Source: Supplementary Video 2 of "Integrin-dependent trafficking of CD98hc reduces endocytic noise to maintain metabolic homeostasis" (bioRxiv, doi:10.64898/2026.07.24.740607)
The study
The authors ask how CD98hc, the chaperone of the amino acid transporter LAT1, is taken up and sorted inside cells, using human brain endothelial cells and U2OS cells. The transferrin receptor (TfR) serves as a comparison cargo.

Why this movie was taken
It belongs to a live imaging assay of endosomal sorting tubules. Human iPSC-derived brain endothelial cells (iCE-BECs, day 14) were given a fluorescently conjugated antibody against the extracellular part of CD98hc (100 nM) for about 3 h at 37 °C, washed and filmed live. A companion movie shows a TfR antibody. One greyscale panel: brighter means more antibody signal; no other marker is shown. Widefield fluorescence, 100x oil objective. The assay methods give 4 frames per second for 30 s, with two z-planes 1 µm apart; the file has 200 frames, so its exact frame rate is unsure, and so is whether it is a projection. No clock is printed. Scale bar 10 µm.

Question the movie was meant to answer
Where is the CD98hc antibody signal in these cells, what shapes do the labelled structures have, and how do they behave over the recording?

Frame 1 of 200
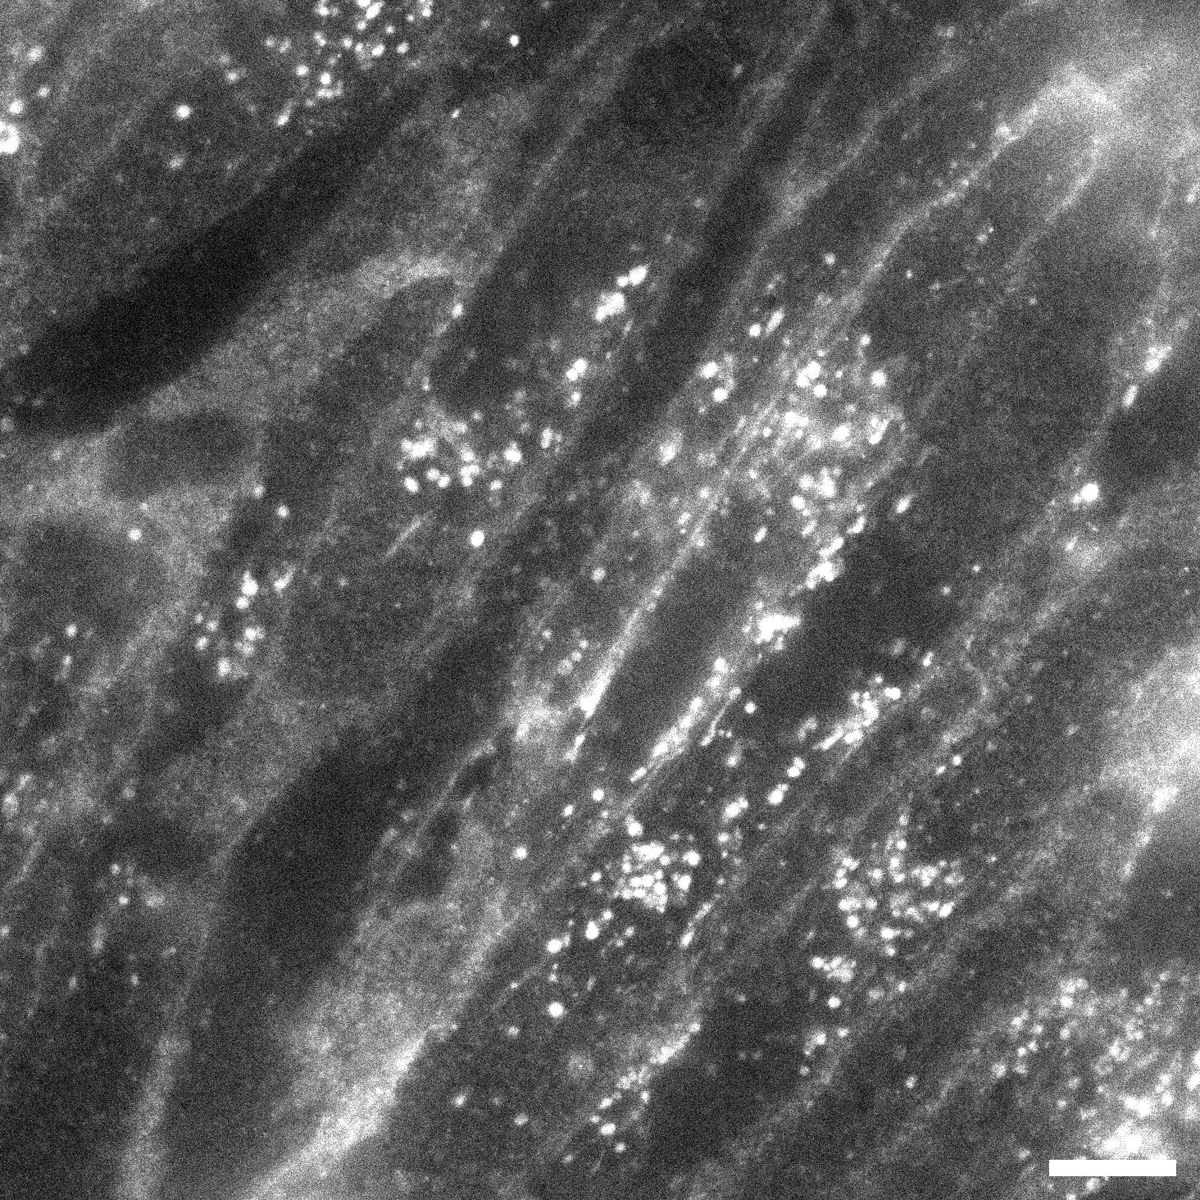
Brain endothelial cells use CD98hc to carry the amino acid transporter LAT1 to the plasma membrane and hold it there, where LAT1 exchanges large neutral amino acids. In other cells CD98 enters without clathrin and largely bypasses the EEA1 endosomes that transferrin uses, passing directly into recycling tubules; in umbilical vein endothelial cells about 20% overlapped with EEA1, and fed CD98 antibody accumulated in LAMP1-positive compartments when lysosomal breakdown was blocked [PMC3839925]. The antibody binds the extracellular part of CD98hc, so intracellular signal reports complexes taken up during the roughly 3 h of feeding, or antibody since separated from its receptor. The movie asks which compartments hold it and how they move.

At the start, these long, aligned cells hold antibody in two pools. Much is already inside, in bright round compartments, many around 1 µm or less across, crowded into clusters, several beside dark ovals that are probably nuclei. These could be late endosomes or lysosomes, though no marker confirms it. A fainter pool covers the cells and sharpens into lines along their edges, consistent with CD98hc remaining at the surface and cell contacts, although widefield blur adds to the haze. A few thin threads, up to about 5 µm long, lie among the puncta; they could be endosomal tubules or membrane folds, and only their movement can help separate these.

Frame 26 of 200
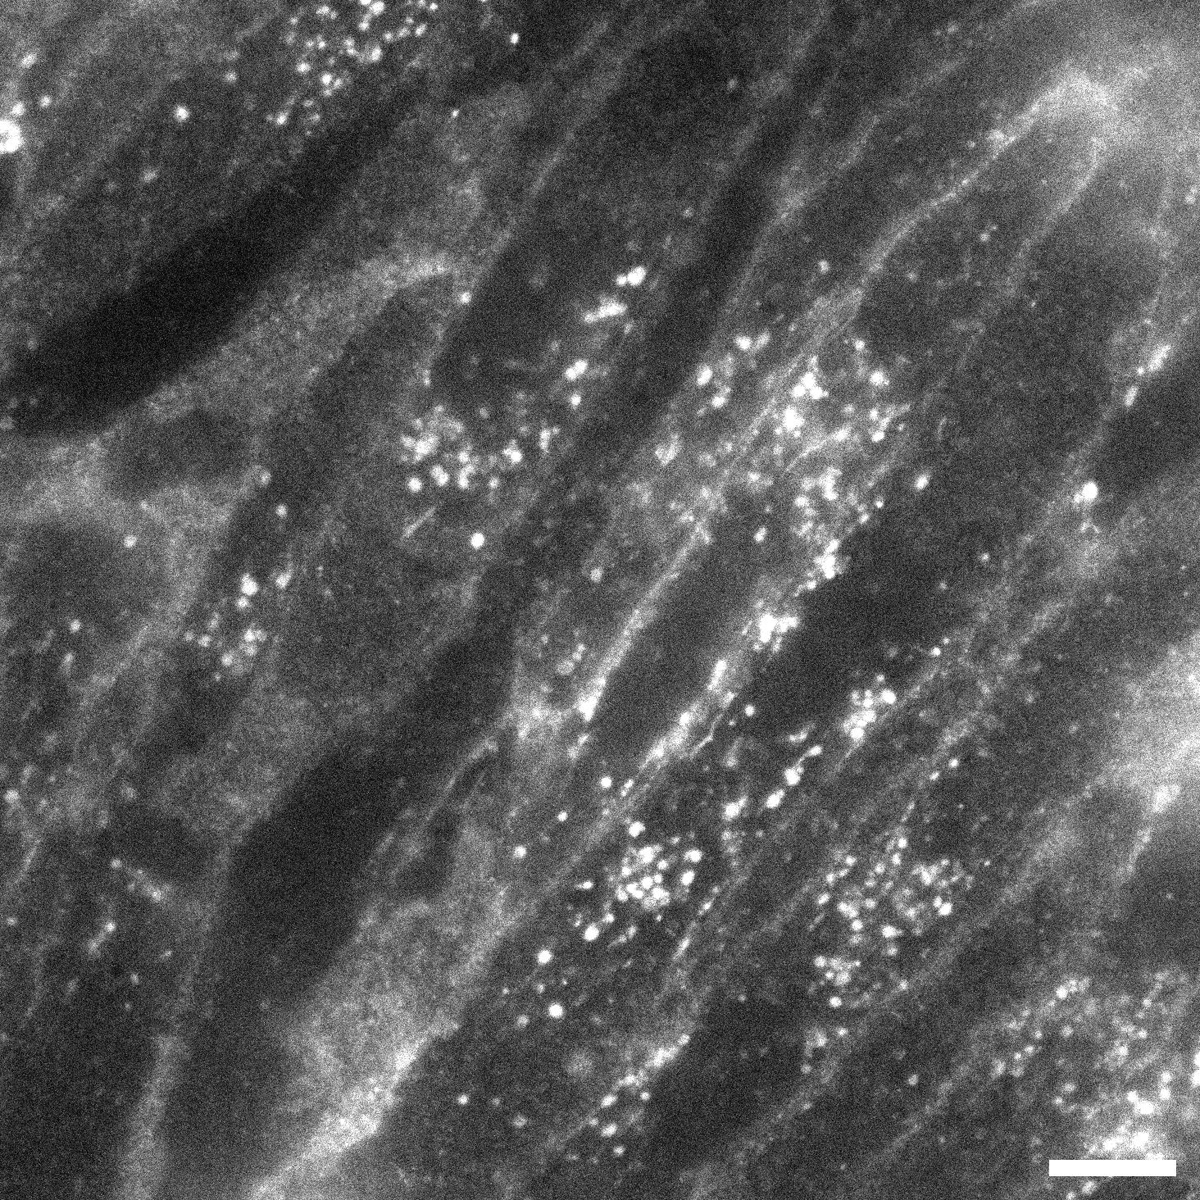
The endosomal system is moving individual carriers over short distances while its main antibody stores stay put. The crowded clusters of round compartments keep their places beside the presumed nuclei, although their members jostle and rearrange. Several separate puncta have shifted 1–2 µm, some along the cell's long axis and in both directions; one beyond the largest perinuclear cluster has travelled about 2.3 µm away from it, while neighbouring ones have barely moved, so this is not drift of the whole cell. That selective movement probably reflects motors pulling some compartments along microtubules, while others are tethered or pausing.

One thread near a perinuclear cluster in a neighbouring cell slides along its own axis toward the cluster, its centre by about 1.5 µm, and shortens from about 5 to 3.5 µm, while a bright round compartment beside it has not moved. Inside the largest cluster, a thin curved thread runs from a bright round body; its free end first draws in, then begins to extend again. Such gliding and length changes favour mobile tubules over membrane folds. The movie does not show either budding from an endosome, nor whether they lead to recycling. Signal along cell edges is essentially unchanged, consistent with a stable surface pool over these seconds.

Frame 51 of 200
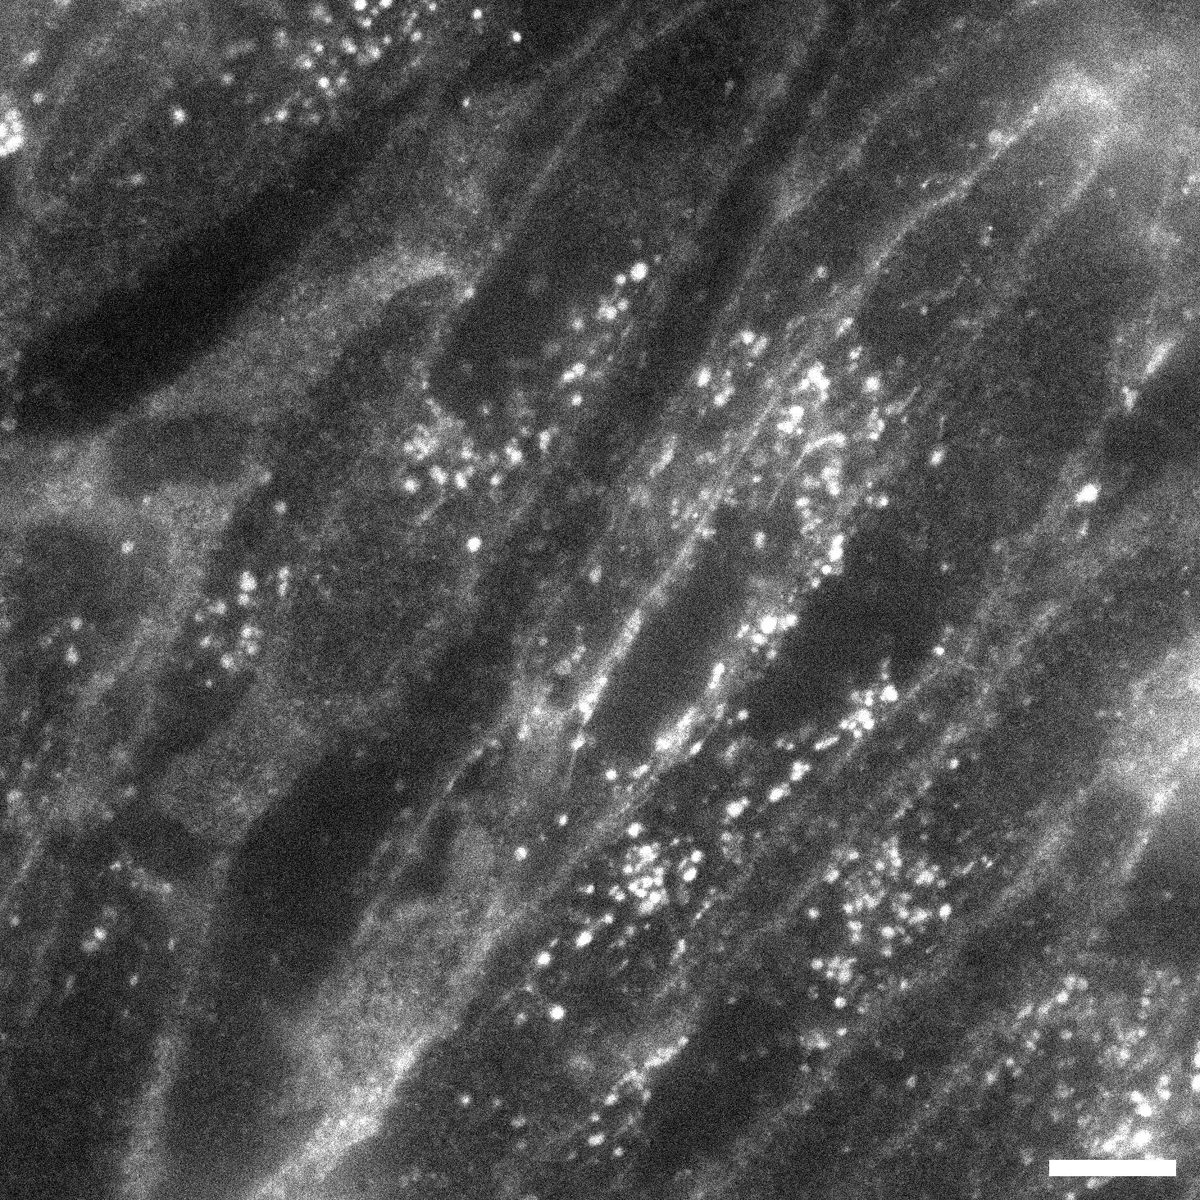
The endosomal system is extending tubules as well as moving round carriers. The curved thread in the largest cluster lengthens: its free limb grows from about 3 to 6 µm along the cell's long axis while its other end stays at a bright round compartment. It is probably an endosomal tubule drawn out by a motor, since one end remains anchored as the other advances; a focus change alone would less readily give this steady advance. At the cluster's outer edge, a second process emerges from a bright compartment and its tip advances about 2 µm. By the end its base looks narrow or interrupted, which could be the start of separation or a stretch leaving focus.

The isolated punctum beyond that cluster rests, then travels about 2 µm further away and halts again, a second directed run that suggests motor engagement followed by pausing or tethering. An elongated compartment about 2 µm long slides roughly 1.5 µm along its cell's long axis toward a small cluster beside a presumed nucleus, whose members are loosely strung out.

The thread followed earlier in the neighbouring cell is fainter but still visible, and has slid on until its leading end reaches the round compartments. The cell-edge signal shows no clear change.

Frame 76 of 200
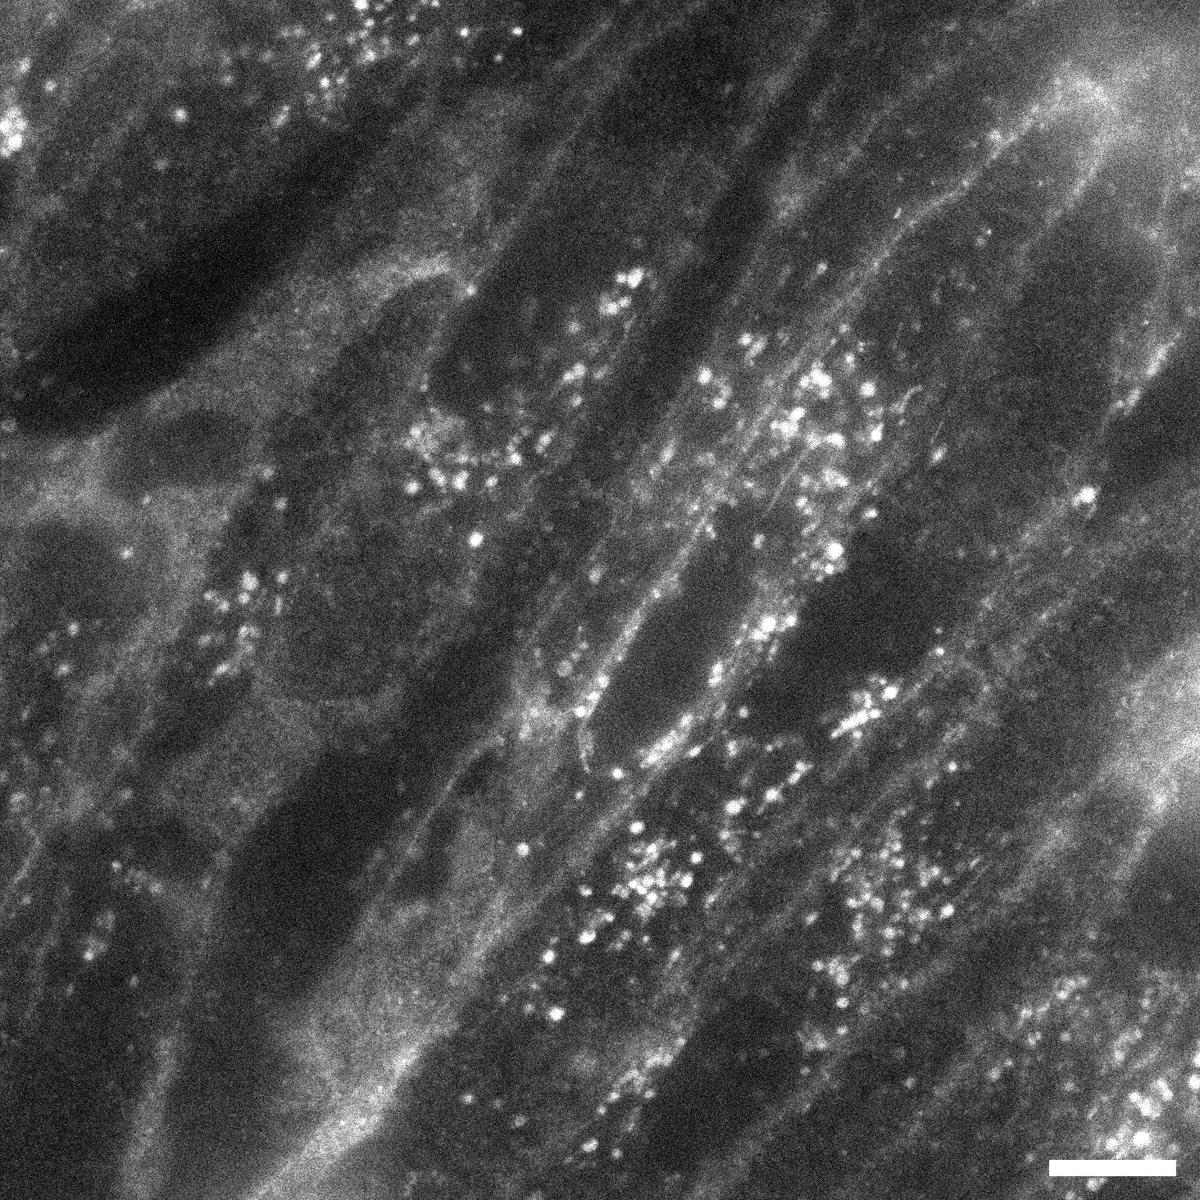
The endosomal system keeps its tubules extended while most of its antibody stores stay anchored. The curved thread in the largest cluster keeps its arc throughout and grows slightly, its free limb reaching about 7 µm while the other end stays at the bright round compartment. A tubule this stable is neither being cut nor being drawn back over these seconds. At the cluster's outer edge, the slender thread advances a little further, then hooks at its tip; it lies separated from the bright compartment it emerged from by a dimmer gap. That could be a detached carrier or a base out of focus, so scission is possible but not shown. Such flexing favours mobile endosomal tubules over fixed membrane folds.

The isolated punctum beyond the cluster, probably the one that made the earlier runs, now stays parked throughout, so these carriers can pause for longer than they travel. The elongated compartment that was sliding toward the small cluster beside a neighbouring presumed nucleus now reaches it, and the cluster tightens into a row along the cell's long axis, probably because its compartments share a microtubule track. Signal along the cell edges stays steady.

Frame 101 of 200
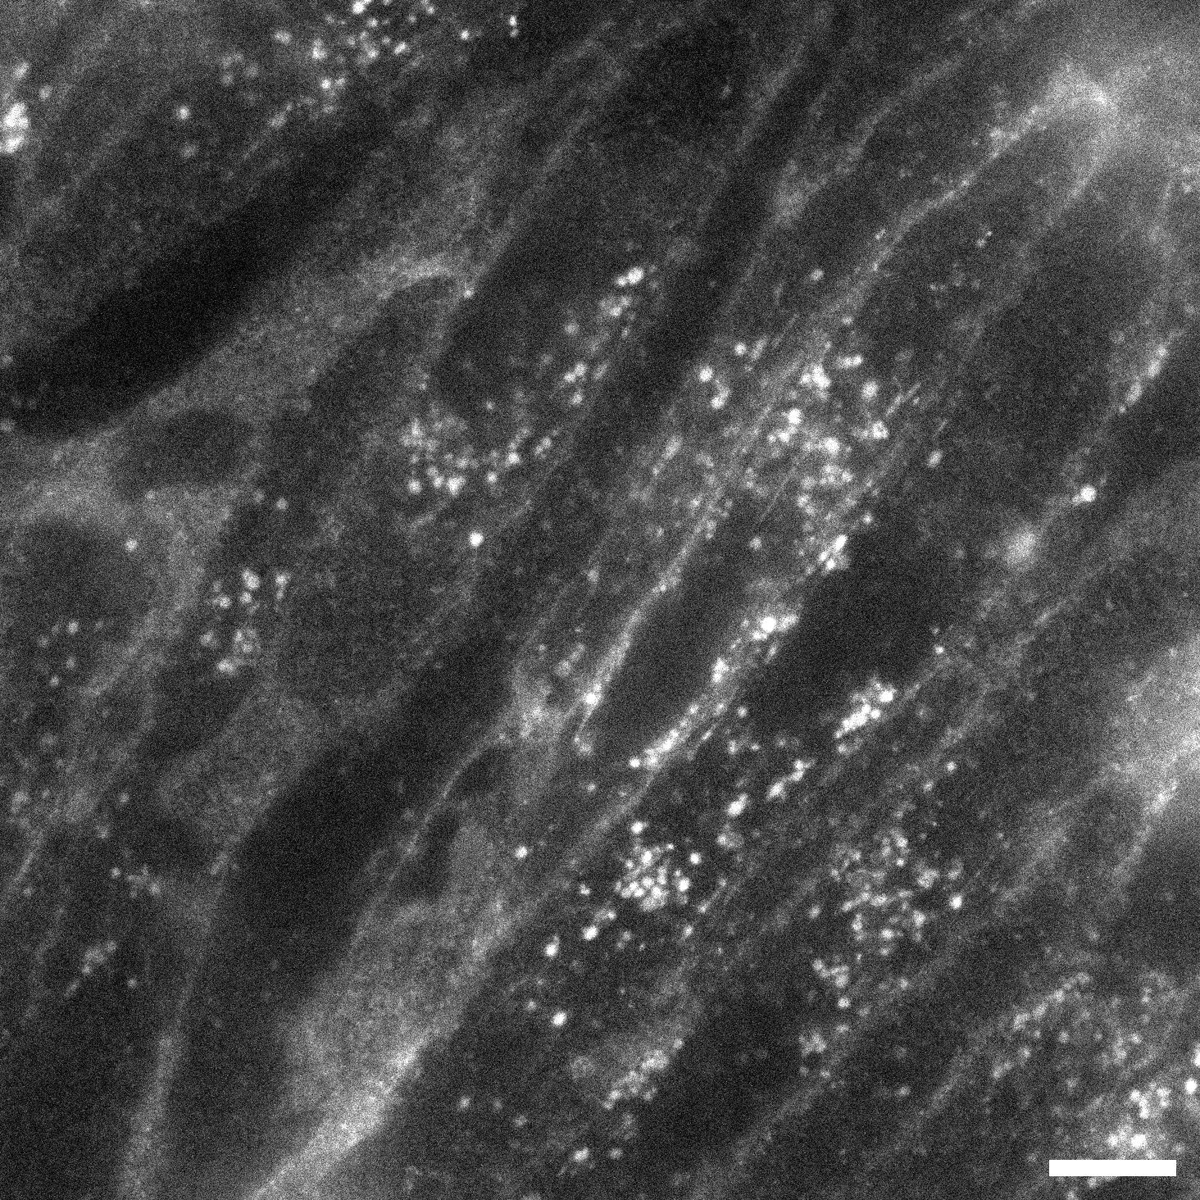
The endosomal system continues to shuffle cargo locally without dispersing its stores. A single round compartment creeps about 1.7 µm toward the end of the row lining the nucleus next to the largest cluster, mostly late in the interval and even then at about half the speed of the isolated punctum's run, so it may be pausing between small motor steps or moving with a shared track. Several micrometres from that row, neighbouring puncta close up into short rods. They could be docking, fusing or simply overlapping at this resolution. The formerly mobile punctum beyond the largest cluster remains parked.

The long tubule in that cluster stays stretched for almost the whole interval, its free limb about 7 µm long. The slender thread at the cluster's outer edge first stands clear of the bright compartment, then extends a faint limb back to it, loses its hook and becomes straight, while a second thin process meets it from the side. The restored contact suggests a flexible, branching or crossing tubule more than a carrier that was cut free, though focus could contribute.

A blurred patch roughly 3 µm wide brightens along a neighbouring cell about midway through and then nearly holds its place. Lacking a sharp outline, it is probably labelled material out of focus, perhaps above the cells, rather than a newly formed endosome. Cell-edge signal remains steady.

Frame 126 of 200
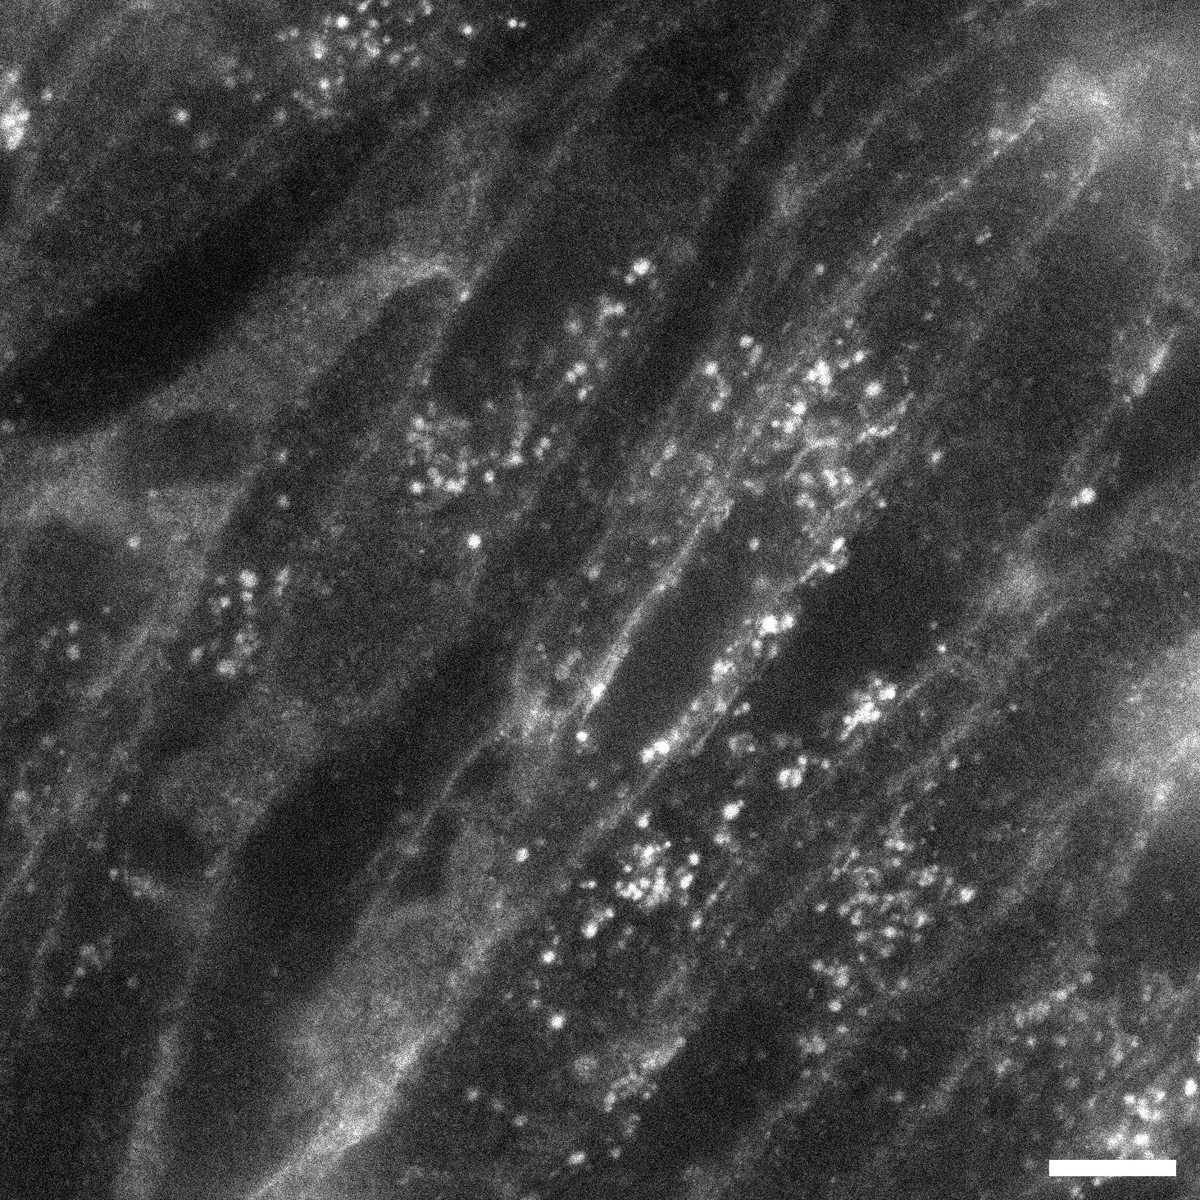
The endosomal system is retracting its longest tubule. The curved thread in the largest cluster, stretched until now, draws its free end back toward its bend within the first few frames, the limb shortening from about 7 to 5 µm, then more slowly to about 3.5 µm. The remaining thread brightens as it shortens and no detached fragment is seen, so its membrane was more probably pulled in, by recoil or a motor, than cut off; a focus shift would not so readily move one end steadily inward. The antibody it held therefore stays with the cluster as far as the movie shows.

The compartment that had crept up to the row beside the presumed nucleus covers its last micrometre quickly, continuing in the same direction, and merges visually with the row's end, where bright signal then gathers. It has probably docked, although fusion cannot be resolved. Several micrometres away, one short rod bends and, late in the interval, folds into a compact group with distinguishable members. That makes a chain of docked or neighbouring compartments more likely than full fusion.

The blurred patch now drifts about 3 µm, spreads and fades while nearby cells hold still, supporting loose material out of focus. Cell-edge signal remains steady.

